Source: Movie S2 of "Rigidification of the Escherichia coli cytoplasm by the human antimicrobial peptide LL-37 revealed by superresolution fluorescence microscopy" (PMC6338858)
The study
The authors use live-cell, single-molecule fluorescence microscopy to follow several cytoplasmic components of E. coli (DNA loci, ribosomes, the DNA-binding protein HU, the foreign protein Kaede) with and without LL-37, a positively charged peptide.

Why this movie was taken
It is an example of the raw data for ribosome tracking in treated cells. Strain MSG196 carries the photoconvertible protein mEos2 fused to ribosomal protein S2 on the chromosome, so each spot reports a 30S subunit, free or within a 70S ribosome. Left: phase contrast, showing cell outlines. Right: S2-mEos2 fluorescence, in greyscale. Recording begins 30 min after the onset of treatment with 4 µM LL-37 and lasts 3 s at 30 ms per frame (100 frames). The printed clock counts from the start of the recording. No scale bar is visible.

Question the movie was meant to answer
Where do individual labelled ribosomal subunits appear in LL-37-treated cells, and how, if at all, do they move?

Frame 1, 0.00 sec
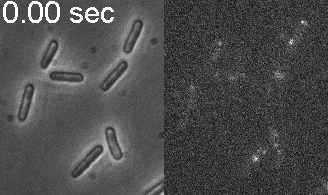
These rod-shaped E. coli cells carry mEos2 on ribosomal protein S2, so each spot marks a 30S subunit, either free or working within a 70S ribosome. Only a few copies per cell are photoconverted at a time, which lets single subunits stand out from the many thousands a growing cell holds. In healthy E. coli, other work shows 70S ribosomes, many strung along mRNA as polysomes, concentrated at the poles and between nucleoid lobes and moving slowly, while free 30S subunits diffuse faster and enter the nucleoid. LL-37 is strongly cationic and permeabilizes both membranes. Ribosomes and DNA are polyanionic, so peptide reaching the cytoplasm could plausibly bind and link them; the recording tests whether the subunits still move.

After 30 min in LL-37, the cells remain intact rods and most are phase-dark, so they have not lysed or lost most of their dense contents, though this says nothing about viability or membrane permeability; the shorter lower cell is clearly paler inside. Labelled subunits lie within the cell outlines: the uppermost cell has one at a pole and another toward its opposite end, while a lower cell has a bright one near its middle. Other cells show fainter, broader signal, perhaps from out-of-focus, moving or overlapping molecules. One 30 ms exposure cannot establish mobility.

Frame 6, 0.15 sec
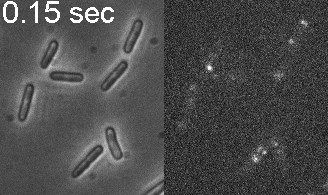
The best-resolved 30S subunits are staying where they are. The two in the uppermost cell and the bright one near the middle of a lower cell hold position within about a spot width over 0.15 s. A free 30S subunit (roughly 0.5 µm²/s in healthy cells, from other work) would typically wander about half a micrometre in that time, so these are probably held in slow complexes. Ordinary polysomes would shift only about 0.2 µm, so this interval cannot yet separate normal translating ribosomes from ones locked by LL-37.

In the upper-left cell, a subunit marks one pole until 0.06 s and is gone at 0.09 s; a bright one then appears at the opposite pole by 0.12 s. One ribosome crossing the cell that fast is implausible, so these are probably two molecules, one mEos2 blinking or bleaching and another being photoconverted or recovering. New spots near a pole of the lower cell likely arise the same way.

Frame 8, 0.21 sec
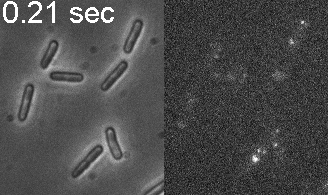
The subunit at the lower pole of the upper-left cell goes dark without travelling: bright at 0.15 s, it is much dimmer in the same place at 0.18 s and undetectable at 0.21 s. Dimming in place fits mEos2 bleaching or blinking partway through an exposure, or two overlapping labels switching off in turn, better than a ribosome leaving. A spot already present near this cell's middle while the polar one was fading is therefore probably a different molecule, and it remains faintly there at 0.21 s.

The subunits in the uppermost cell and those between mid-cell and one pole of the lower cell still hold their places, as does one near the middle of its neighbour. Their persistence to 0.21 s strengthens the case against free 30S diffusion, but not yet against ordinary polysome motion. Fast subunits would blur into the faint haze seen in other cells, so the sharp spots favour slow molecules.

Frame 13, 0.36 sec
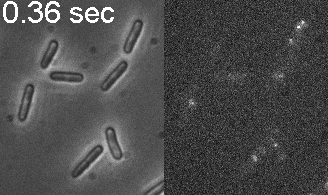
Several 30S subunits remain in place as their mEos2 labels flicker, so the signal is changing faster than the ribosomes appear to move. In the uppermost cell, the polar subunit persists while another lights up inward of it at 0.27 s and stays. The one toward the opposite end fades to near invisibility by 0.33 s, then reappears in the same place at 0.36 s. This is probably one blinking label on a ribosome that barely moved while dark, though a second molecule nearby is possible.

The lower cell's bright mid-cell subunit dims in place, and its two neighbours stay visible until 0.33 s before nearly vanishing at 0.36 s, again without visible travel. The subunit near the middle of the adjacent cell has held position throughout. The horizontal cell is not all haze: a small spot near one end brightens at 0.30 s and fades where it stood.

Over 0.36 s, an ordinary polysome would typically shift about 0.2–0.3 µm, from diffusion coefficients measured in healthy cells (PMC4488752, PMC8986856). The steadiest subunits appear to move less, hinting at unusual confinement, but a few short tracks cannot establish that LL-37 has locked them.

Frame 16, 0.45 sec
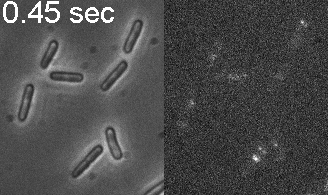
The lower cell's subunits were blinking, not lost: the two neighbours that had nearly vanished are coming back at the same places from 0.39 s, while the mid-cell one brightens again where it stood. Reappearance on the same sites supports slow ribosomes with labels switching on and off, since mobile ones would have wandered while dark.

The adjacent cell's central subunit also keeps its place. Beside it, a brighter molecule flashes for a single exposure at 0.39 s, too briefly to tell a blink from a fast subunit leaving. In the leftmost cell, a subunit near the middle, first distinct at 0.33 s, holds one site through 0.45 s. In the uppermost cell, the subunit toward the opposite end and then the inner polar one go dark without travelling, leaving the outermost; these may be bleached or blinking. A mid-cell signal emerges in the upper-left cell at 0.42 s.

The steadiest positions now span 0.45 s, modestly strengthening the hint of confinement. In the horizontal cell, the spot near one end relights in place at 0.39 and 0.45 s, so that cell holds at least one slow subunit; the haze along the rest of it could still be mobile or out-of-focus molecules.

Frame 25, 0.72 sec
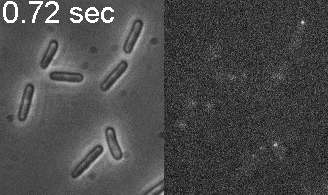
Labels keep switching off while the surviving 30S subunits stay put, so LL-37-treated ribosomes look increasingly confined. The central subunit of the shorter lower cell and the outermost polar one in the uppermost cell show no net shift by 0.72 s: their positions scatter by only about 0.03 µm, taking a cell as roughly 1 µm wide. Over that time an ordinary polysome would typically drift about 0.25–0.4 µm, which should be visible here. The cell wall limits movement at a pole, so the central subunit is the stronger witness, but untreated cells would be the real test.

In the longer lower cell, the bright mid-cell signal is broad around 0.48–0.54 s, compact by 0.60 s, and collapses in place between 0.63 and 0.66 s. This suggests several labelled subunits close together, perhaps in one polysome or aggregate, bleaching or blinking in turn. Its neighbour likewise fades without travelling. The leftmost cell's mid-cell subunit holds its site to about 0.63 s. In the uppermost cell, a molecule appears inward from the pole at 0.60 s and is gone by 0.63 s, too brief to track. In the upper-left cell, a mid-cell subunit lights at 0.69 s where one stood at 0.18–0.21 s.

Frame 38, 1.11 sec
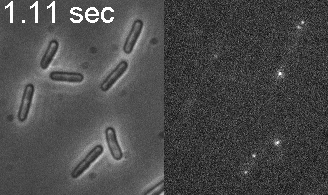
The best-followed ribosomal subunit, at the pole of the uppermost cell, has stayed locked in place for the whole 1.11 s, in which an ordinary polysome would typically drift about 0.3–0.5 µm. That strengthens the case for abnormal confinement, although the polar wall still restricts it and so long-lived a spot could be several mEos2 labels clustered together. The inner polar spot has relit where it was at 0.27–0.39 s.

My stronger witness, the central subunit of the shorter lower cell, went dark by 0.78 s. A label flashes brightly at 0.93 s and again from 1.05 s, about 0.2–0.3 µm from the old site, toward the long axis and one pole, so it could be a small displacement or a neighbouring molecule.

Sites lit before keep lighting again. In the upper-left cell, a pole lights at 0.87 s where it did at 0.12–0.18 s, and the mid-cell site seen at 0.69 s holds from 0.96 to 1.05 s and is dim by 1.11 s. In the longer lower cell, an early site near a pole relights from 0.78 to 0.84 s, and two others hold from about 1.05 s. In the uppermost cell, a subunit lights nearer mid-cell from 0.87 s and fades by 0.93 s. Held subunits therefore occur at mid-cell as well as poles. The persistent haze elsewhere could still hide mobile subunits.

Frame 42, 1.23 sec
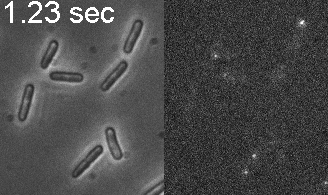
The 30S subunits keep holding their sites while their mEos2 labels switch. The one near the middle of the upper-left cell relights in the same place at 1.17 s and 1.23 s, with dark exposures between, so its earlier dimming was probably blinking. In the longer lower cell, two subunits stay put from 1.05 to 1.23 s, too short a stretch to separate confinement from ordinary polysome drift.

In the uppermost cell, the inner polar spot goes dark at 1.14 s and the outer one brightens at 1.17 s with almost no displacement. This makes several labels close together there, perhaps in one polysome or aggregate, more likely than a single long-lived mEos2.

The shorter lower cell's subunit shifts by less than a spot width before vanishing by 1.20 s. In the cell just below the uppermost one, a bright mid-cell subunit collapses into haze at 1.14 s, as if bleaching, blinking or leaving focus. The horizontal cell's haze becomes patchy, without a trackable subunit, so a mobile fraction remains possible.

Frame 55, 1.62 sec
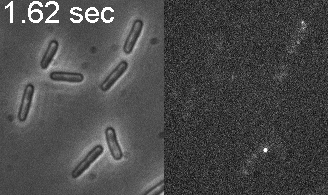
The inner 30S subunit of the longer lower cell gives the best evidence yet of confinement away from a pole. It holds one site from 1.05 to at least 1.56 s, its position scattering by only about 0.02 µm, with only a faint trace left at 1.62 s, whereas an ordinary polysome would typically drift about 0.2–0.35 µm. My previous note called this track too short to judge; it now favours restraint. Its companion weakens after 1.35 s but stays at its own site, dim, to 1.62 s, so it too is held for about 0.6 s. A new label emerges at the near pole at 1.56 s and is bright there by 1.59 s, freshly photoconverted or relit.

In the upper-left cell, the mid-cell spot is dark by 1.29 s and a polar one is bright, staying there while dimming at 1.35 s. Crossing over a micrometre in 0.06 s is implausible for a ribosome, and this pole lit at the same place at 0.12–0.18 and 0.87 s, so these are probably separate held subunits that blink.

The uppermost cell's polar signal persists within a spot width. Grainy haze along that cell could be overlapping dim labels or a mobile fraction.

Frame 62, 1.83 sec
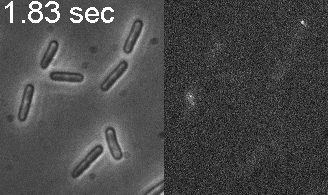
The 30S subunit newly lit at the near pole of the longer lower cell holds its site from 1.62 to 1.71 s, then is undetectable by 1.74 s with no sign of travel, probably bleached or blinking. A track this short, at a pole, adds little evidence of confinement. The uppermost cell's polar cluster is stronger: it remains within about a spot width of where it began 1.83 s ago. It widens into close neighbours at 1.74 s and again faintly at 1.83 s, which supports several labels switching in one held group.

The leftmost cell again shows subunits near mid-cell. One site lights at 1.77 s, is dark at 1.80 s while a dimmer signal stands a little further along the cell, and both are lit at 1.83 s. The dimmer site is where a subunit held from 0.33 to about 0.63 s. Two held subunits with blinking labels therefore fit better than one free 30S subunit stepping several tenths of a micrometre back and forth, though a single fast step cannot be excluded.

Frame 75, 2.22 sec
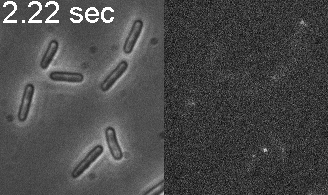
The leftmost cell's signals keep returning to two fixed sites, as expected of restrained 30S subunits. The site nearer its upper pole stays lit to 1.95 s and then goes dark, while the lower one shows very faintly at 2.10 s and clearly at 2.19–2.22 s.

The uppermost cell's polar cluster keeps its place for the full 2.22 s, when an ordinary polysome would typically drift about 0.4–0.7 µm, although the pole still limits its movement. The same cell gives the clearest candidate for movement so far. A subunit near the opposite pole at 1.95 s brightens at 1.98 s, lies about 0.3 µm closer to mid-cell at 2.01 s with similar brightness, and is gone at 2.04 s, when a spot stands about 0.8 µm further in and holds to 2.13 s. The first step is possible for a free 30S subunit. The second is too far for one exposure, and it ends close to a site lit at 1.62–1.68 s, so a separate held molecule is likelier there.

In the longer lower cell, a bright polar subunit appears at 2.16 s and dims in place by 2.22 s, on the site lit until 1.71 s. A fainter one at 2.22 s marks the inner site held from 1.05 to 1.56 s. Both are probably relit labels or other members of held groups.

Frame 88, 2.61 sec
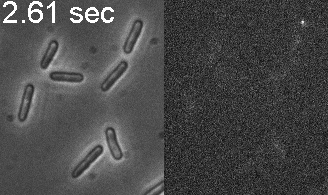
Sharp, held 30S subunits keep appearing while their neighbours go dark, so restraint is not peculiar to one cell. In the shorter lower cell, a subunit near the middle shows by 2.28 s and stays put through 2.46 s, then is gone by 2.49 s, probably bleached or blinking. That argues against a free 30S subunit, and it stands where a label was lit at 1.05–1.11 s, so this spot has kept its place for over a second if the same ribosome or group is responsible. It lights as the longer cell's polar subunit disappears; since these are separate cells, they must be different molecules. In the cell below the uppermost one, a spot near one end flashes at 2.46 s.

In the uppermost cell, the polar cluster persists to 2.61 s without net travel. A mid-cell site there, lit also at 2.04–2.13 s, is back at 2.34 s, nearly dark at 2.40 s, bright in the same place at 2.49 s and faint at 2.61 s. This return favours a held subunit with blinking mEos2, adding evidence away from the pole. The upper-left cell's brief flash at 2.34 s cannot be tracked.

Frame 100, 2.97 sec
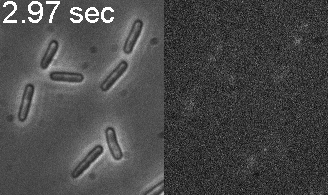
The uppermost cell's main polar subunit stays put until 2.91 s, then drops to near background in one exposure by 2.94 s, as expected if one long-lived mEos2 carried most of the late signal and bleached or blinked. Nothing travels away: the faint trace left at 2.97 s is a dimmer neighbour across the same pole, about half a micrometre off, which was already lit at 2.67 s and 2.85–2.91 s. The same cell's mid-cell site brightens again by 2.91 s where it was at 2.61 s, strengthening the case for restraint away from the pole.

In the longer lower cell, a 30S label lights at 2.67 s and flickers at one site until 2.76 s, dark by 2.79 s; this is the inner site held at 1.05–1.56 s and seen at 2.22 s, so it has hardly moved in over a second and a half. A dimmer signal from 2.85 s lies a few tenths of a micrometre closer to mid-cell: probably another label, though a shifted subunit is possible. In the cell below the uppermost one, the end spot of 2.46 s relights in place at 2.64 s.

Overall, trackable subunits mostly stay put, consistent with LL-37 linking polyanionic ribosomes into a rigid network. The movie cannot show that mechanism, and faint haze may hide mobile subunits.

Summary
Each spot reports a 30S subunit, free or within a 70S ribosome, made visible by mEos2 on S2. In healthy E. coli, other work shows polysomes drifting slowly (about 0.02–0.06 µm²/s) and free 30S subunits moving several times faster (PMC4488752, PMC8986856). Here, after 30 min in LL-37, the cells keep their rod outlines for the whole 3 s while sharp subunits mostly hold their sites and their labels switch on and off.

The uppermost cell's main polar spot stays in place from 0.00 to 2.91 s, scattering by about 0.02 µm, then drops to near background in one exposure by 2.94 s. The shorter lower cell's central subunit holds from 0.00 to 0.75 s, and an inner subunit of the longer lower cell from 1.05 to about 1.56 s. Labels also return to old sites: of 45 new lightings, 21 fell within about 0.15 µm of a place lit earlier in the same cell, where about 3 would be expected by chance. Few sharp spots remain at the end, probably through bleaching. LL-37 probably links polyanionic ribosomes into a rigid network; related cationic peptoids do aggregate bacterial ribosomes (PMC5711933). That mechanism is not visible here.

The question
The movie answers this partly. Labelled subunits appear inside the cells, at poles and near mid-cell, and those that can be followed show little or no net movement. The best evidence away from a pole is the shorter lower cell's central subunit (0.00–0.75 s) and the longer lower cell's inner site (1.05–1.56 s, relit at 2.22 and 2.67 s). Each scatters by about 0.03 µm or less, where ordinary polysomes would drift 0.2–0.4 µm. These argue against free 30S diffusion and favour more restraint than ordinary polysomes show. The movie has no untreated control or scale bar, so distances assume cells about 1 µm wide, and bright held spots are the easiest to follow. Polysomes anchored at the membrane could also look still. The haze could hide fast subunits, and a shift of about 0.3 µm in the uppermost cell between 1.98 and 2.01 s is the best candidate for one.

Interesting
1. The uppermost cell's pole holds close neighbours that light separately (0.36, 1.11, 2.97 s), and its main spot gains about half its brightness from 1.17 to 1.35 s without moving. They could belong to one polysome or a ribosome aggregate. I am fairly sure there are several labels, but unsure what binds them. Reconstructing all localizations, with and without mRNA-depleting rifampicin, or cryo-electron tomography, would help.

2. The horizontal cell gives mostly haze, with one weak spot near an end that blinks in place from about 0.03 to 1.05 s, whereas other cells show bright, held subunits. It might retain more mobile ribosomes, having taken up less peptide, or lie partly out of focus. In earlier work at this dose, about 40% of cells were not yet permeabilized at 30 min (PMC5509375). My confidence is low. Fluorescent LL-37 imaged with ribosome tracking in the same cells, using shorter exposures and several focal planes, would separate these.

3. The shorter lower cell is clearly paler inside in phase contrast than its longer neighbour throughout. It might have lost cytoplasmic material or have less dense cytoplasm, yet it still holds sharp subunits. I am fairly sure of the contrast difference, but not its cause. Quantitative phase imaging before and after LL-37, with a membrane-permeability dye, would test this.

